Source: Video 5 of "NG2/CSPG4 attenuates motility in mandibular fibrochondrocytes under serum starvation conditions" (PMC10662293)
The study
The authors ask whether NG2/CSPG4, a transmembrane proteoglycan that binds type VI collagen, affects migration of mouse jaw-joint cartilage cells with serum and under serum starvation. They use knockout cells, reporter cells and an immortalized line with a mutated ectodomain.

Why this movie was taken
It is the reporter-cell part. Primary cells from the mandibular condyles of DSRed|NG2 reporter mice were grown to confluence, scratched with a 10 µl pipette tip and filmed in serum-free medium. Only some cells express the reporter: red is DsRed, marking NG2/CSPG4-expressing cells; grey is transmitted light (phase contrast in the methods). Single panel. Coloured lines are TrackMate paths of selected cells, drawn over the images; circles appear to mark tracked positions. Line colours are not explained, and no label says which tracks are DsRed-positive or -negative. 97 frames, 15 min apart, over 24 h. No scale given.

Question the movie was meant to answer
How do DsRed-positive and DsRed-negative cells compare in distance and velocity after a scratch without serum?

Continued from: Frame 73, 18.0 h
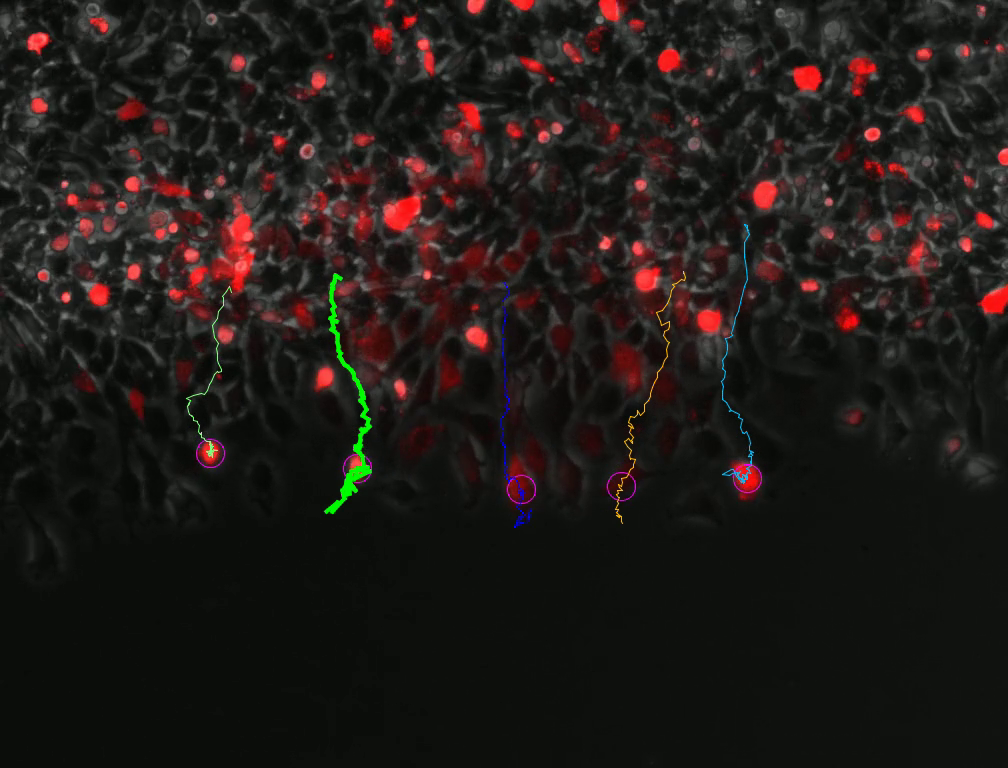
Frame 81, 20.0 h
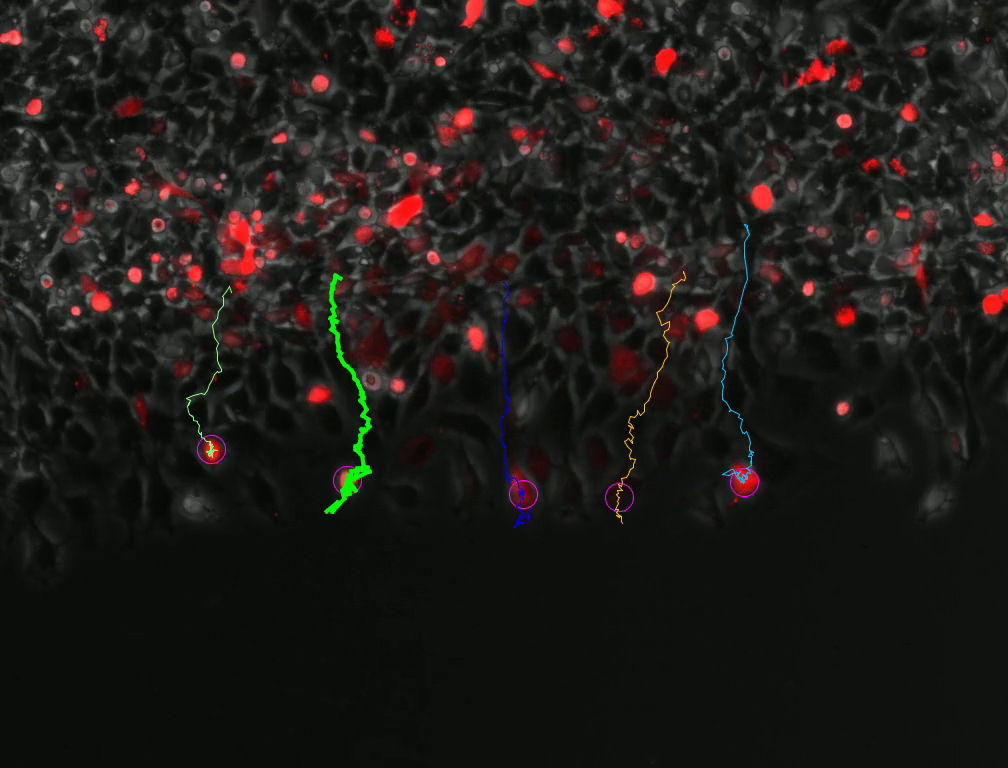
The connected front is now close to stalling where it is tracked. All five cells fall below their own averages since wounding, including the fourth, which drops to about half. That weakens my 18 h argument against a general loss of drive; prolonged serum starvation or rising drag from followers could contribute. The second goes farthest, but mainly after 19.2 h and obliquely; the middle and rightmost barely advance and the leftmost makes no forward gain. The dimly labelled fourth cell's net distance still lies among the others'.

Slowing is not universal, however: a phase-bright cell on the far flank beyond the rightmost track, without obvious DsRed, crawls roughly three times farther than any tracked cell. More free space there may help.

The reporter cell that rounded at 17.5 h lengthens briefly at 18.2 to 18.5 h, then stays small and compact with no daughters, making mitosis less likely than detachment or death. Beside it a faintly labelled cell swells into a pale round body. Another dim reporter cell behind that flank contracts into a small bright body by 18.5 h, so failing adhesion or survival under starvation is possible.

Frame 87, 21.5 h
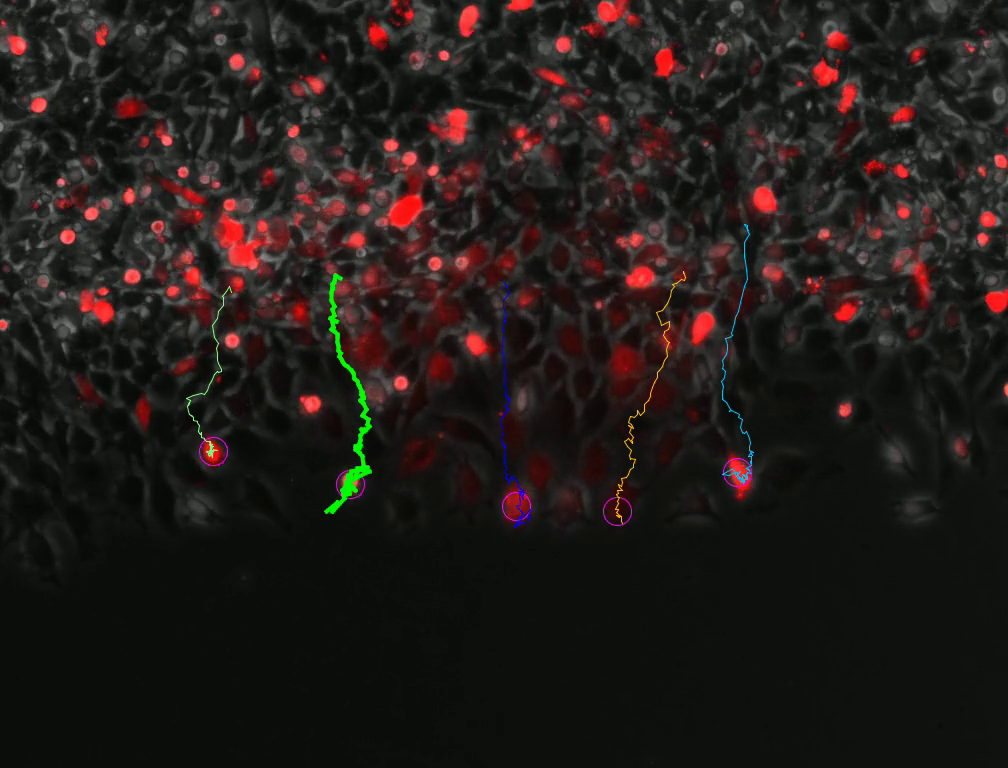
The front has nearly stopped as a whole but is still restless: cells probe and contract, yet little of that becomes forward movement. The middle DsRed-positive cell and the dimmer fourth each advance a short way, the fourth steadily until 21.0 h. The leftmost and second make almost no net progress, and the rightmost slips back slightly while a new DsRed-filled tip points toward the gap, as if tension from followers offsets its traction. The fourth's net distance now about equals the rightmost's, so one of the dimmest and one of the brightest tracked reporter cells have travelled equally far.

The fast flank cell still moves farther than the tracked cells but now sideways along the margin, so free space alone does not keep it heading outward.

Behind the second track, a strongly labelled cell stretches along the margin, then compacts with little gain. Nearer the leftmost track, a dim, flat reporter cell becomes a bright round body by about 21.2 h, without visible daughters. This adds to the earlier roundings and fits failing adhesion or survival without serum, though mitotic entry remains possible.

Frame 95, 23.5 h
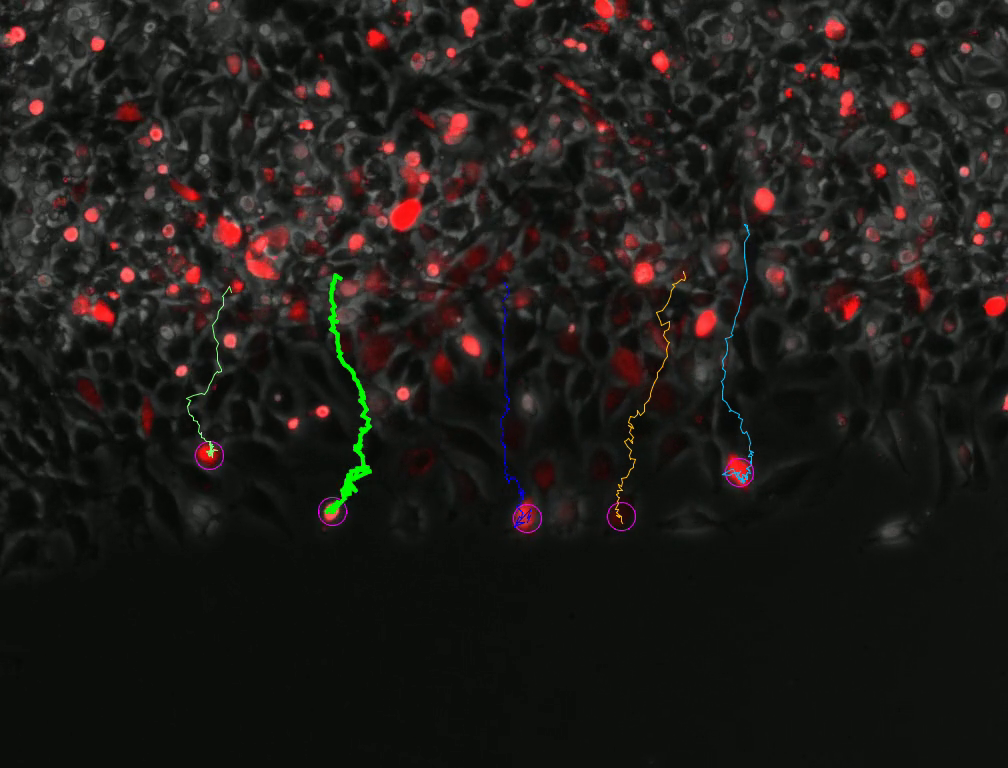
The front is still near its limit, while some reporter cells behind it are failing. The DsRed-positive second cell goes farthest, speeding up obliquely after about 22.8 h and keeping a compact body, so a long stall was a pause rather than exhausted motility. The middle cell shifts slightly, and the leftmost, the fourth and the rightmost gain almost nothing. Net distances are now nearly equal for the fourth, rightmost, second and middle cells; only the leftmost trails clearly.

Between the leftmost and second tracks, a strongly labelled cell blebs by 21.8 h and separates into small, unequal round bodies by 22.2 h that never spread. That fits apoptotic fragmentation better than division, though no death marker confirms it. Nearby, a dim flat reporter cell rounds by 22.2 h, and the body that contracted behind the far flank fades to a remnant, strengthening the case for death or detachment. Serum starvation is a likely stress, but reporter-negative deaths would be harder to see, so NG2 is not implicated.

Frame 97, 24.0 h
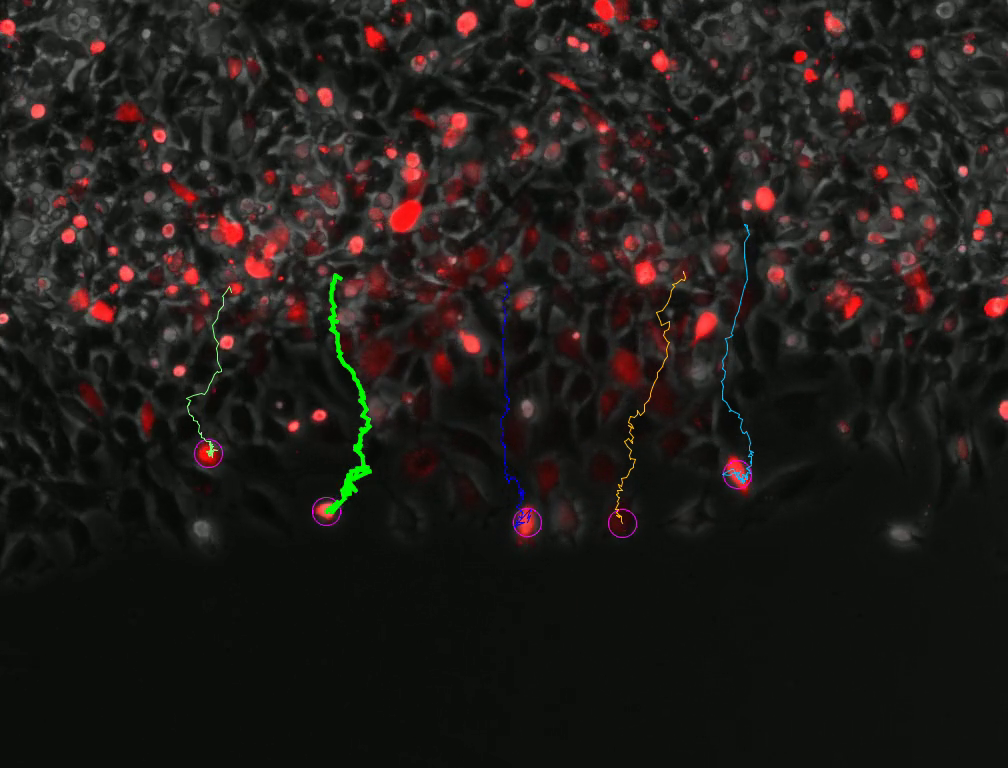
The front ends the day nearly stationary, with the gap still open: no tracked cell gains much, and only the fourth keeps edging outward. It finishes slightly ahead of the rightmost, middle and second cells in net distance, with the leftmost well behind. The fourth is dimmer than the rest but not DsRed-free, so no tracked cell remains a true negative and the set cannot show how NG2 affects distance or velocity.

Contraction continues without advance. A cell lacking obvious DsRed at the very edge, just ahead of the leftmost tracked cell, rounds into a small phase-bright body. Another, just beyond the fourth, contracts at 23.8 h but has spread again by 24.0 h. Weakening adhesion or unbalanced tension could explain both; the second shows that contraction can reverse, and together they show that it is not confined to reporter cells.

Behind the second track, a small bright reporter body holds its signal until 23.8 h, then becomes dim and ragged. Loss that abrupt is too quick for falling expression; membrane rupture with leakage of DsRed is likely, though detachment out of focus is possible.

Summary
Scratching released fibrochondrocytes from contact on one side, and they closed part of the gap by collective crawling. From 0 to 2 h, a compressed, DsRed-rich rim relaxed while thin lamellae spread from beneath it. By 4 to 6.2 h, flat cells formed a connected front, and DsRed-filled tips extended before cell bodies followed, as expected if actin-driven protrusion and adhesion are followed by contraction. From 8.8 to 11.2 h, cells behind the front elongated toward the gap, so traction was probably passed back through junctions. About four-fifths of the tracked cells' average net advance was complete by 14 h. The front then slowed unevenly: over the last 4 h the tracked cells gained ground at roughly a third of their rate over the first 14 h, and the gap stayed open. Individual pauses, resumed movement and retractions show that motility persisted without efficient advance. In the study's other movies, unlabelled control cells without serum also slow in the second half and leave the gap open, whereas control cells with serum keep advancing until it is nearly closed. Fading growth signals therefore probably contribute, as in serum-starved dermal fibroblasts, which migrate at less than half their usual speed (PMC7529912); failing adhesion or drag from followers could add to this. From about 17.5 h, some reporter cells rounded, and a few fragmented or lost signal, fitting detachment or death.

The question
The movie cannot answer this as shown. DsRed-positive cells clearly migrate without serum, but they vary: between 0 and 24 h the leftmost covers about two-thirds of the net distance of the second, middle and rightmost. The fourth, the only candidate negative, had no detectable DsRed from about 3 to 10 h, but a weak signal appeared in it from about 10 h and persisted from 13.5 h. It finishes slightly farther than any other in net distance, yet lies within the others' range at 4, 14 and 20 h. Mean net velocities rank identically because all tracks last 24 h. Sampled hourly, the path lengths of the second, middle, fourth and rightmost differ by less than a tenth, with the rightmost longest and the leftmost about a fifth shorter than their average. No cell stayed DsRed-free throughout, and signal below the display floor would be missed. No difference in distance or velocity is established, nor is equality, and DsRed status does not test NG2 function.

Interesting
First, four tracked cells, from the second to the rightmost, end with similar net distances despite changing speed rankings. The second, middle and fourth finish at a common front; the rightmost started deeper in the sheet and finishes more than a cell diameter behind, keeping its place. Junctional coupling may average out individual differences, although many control cells in the serum-free movie break away singly, so coupling is not universal. I am moderately confident; blocking cadherins or tracking sparse cells, with traction measurements, would test it.

Second, compact, bright reporter bodies become more numerous behind the front, from about 9 in the field at 10 to 11 h to about 20 at 14 h and over 30 from 18 h, and at least one fragments around 22 h. This may be starvation- or scratch-related death, although rounding and focus also brighten cells. I am fairly confident for the fragmenting cell and less so for the rest. Caspase and membrane-integrity dyes, with serum and unscratched controls, would test it, counting DsRed-negative cells too.

Third, many cells near the advancing front are dimly DsRed-positive, whereas the brightest mostly stay behind, and the fourth cell gains its weak signal while migrating. Spreading may dilute the signal, the rim may have unpacked, or expression may vary with position or switch on at the front. I am unsure; surface NG2 staining and total DsRed per cell, measured in confocal stacks, would separate these.

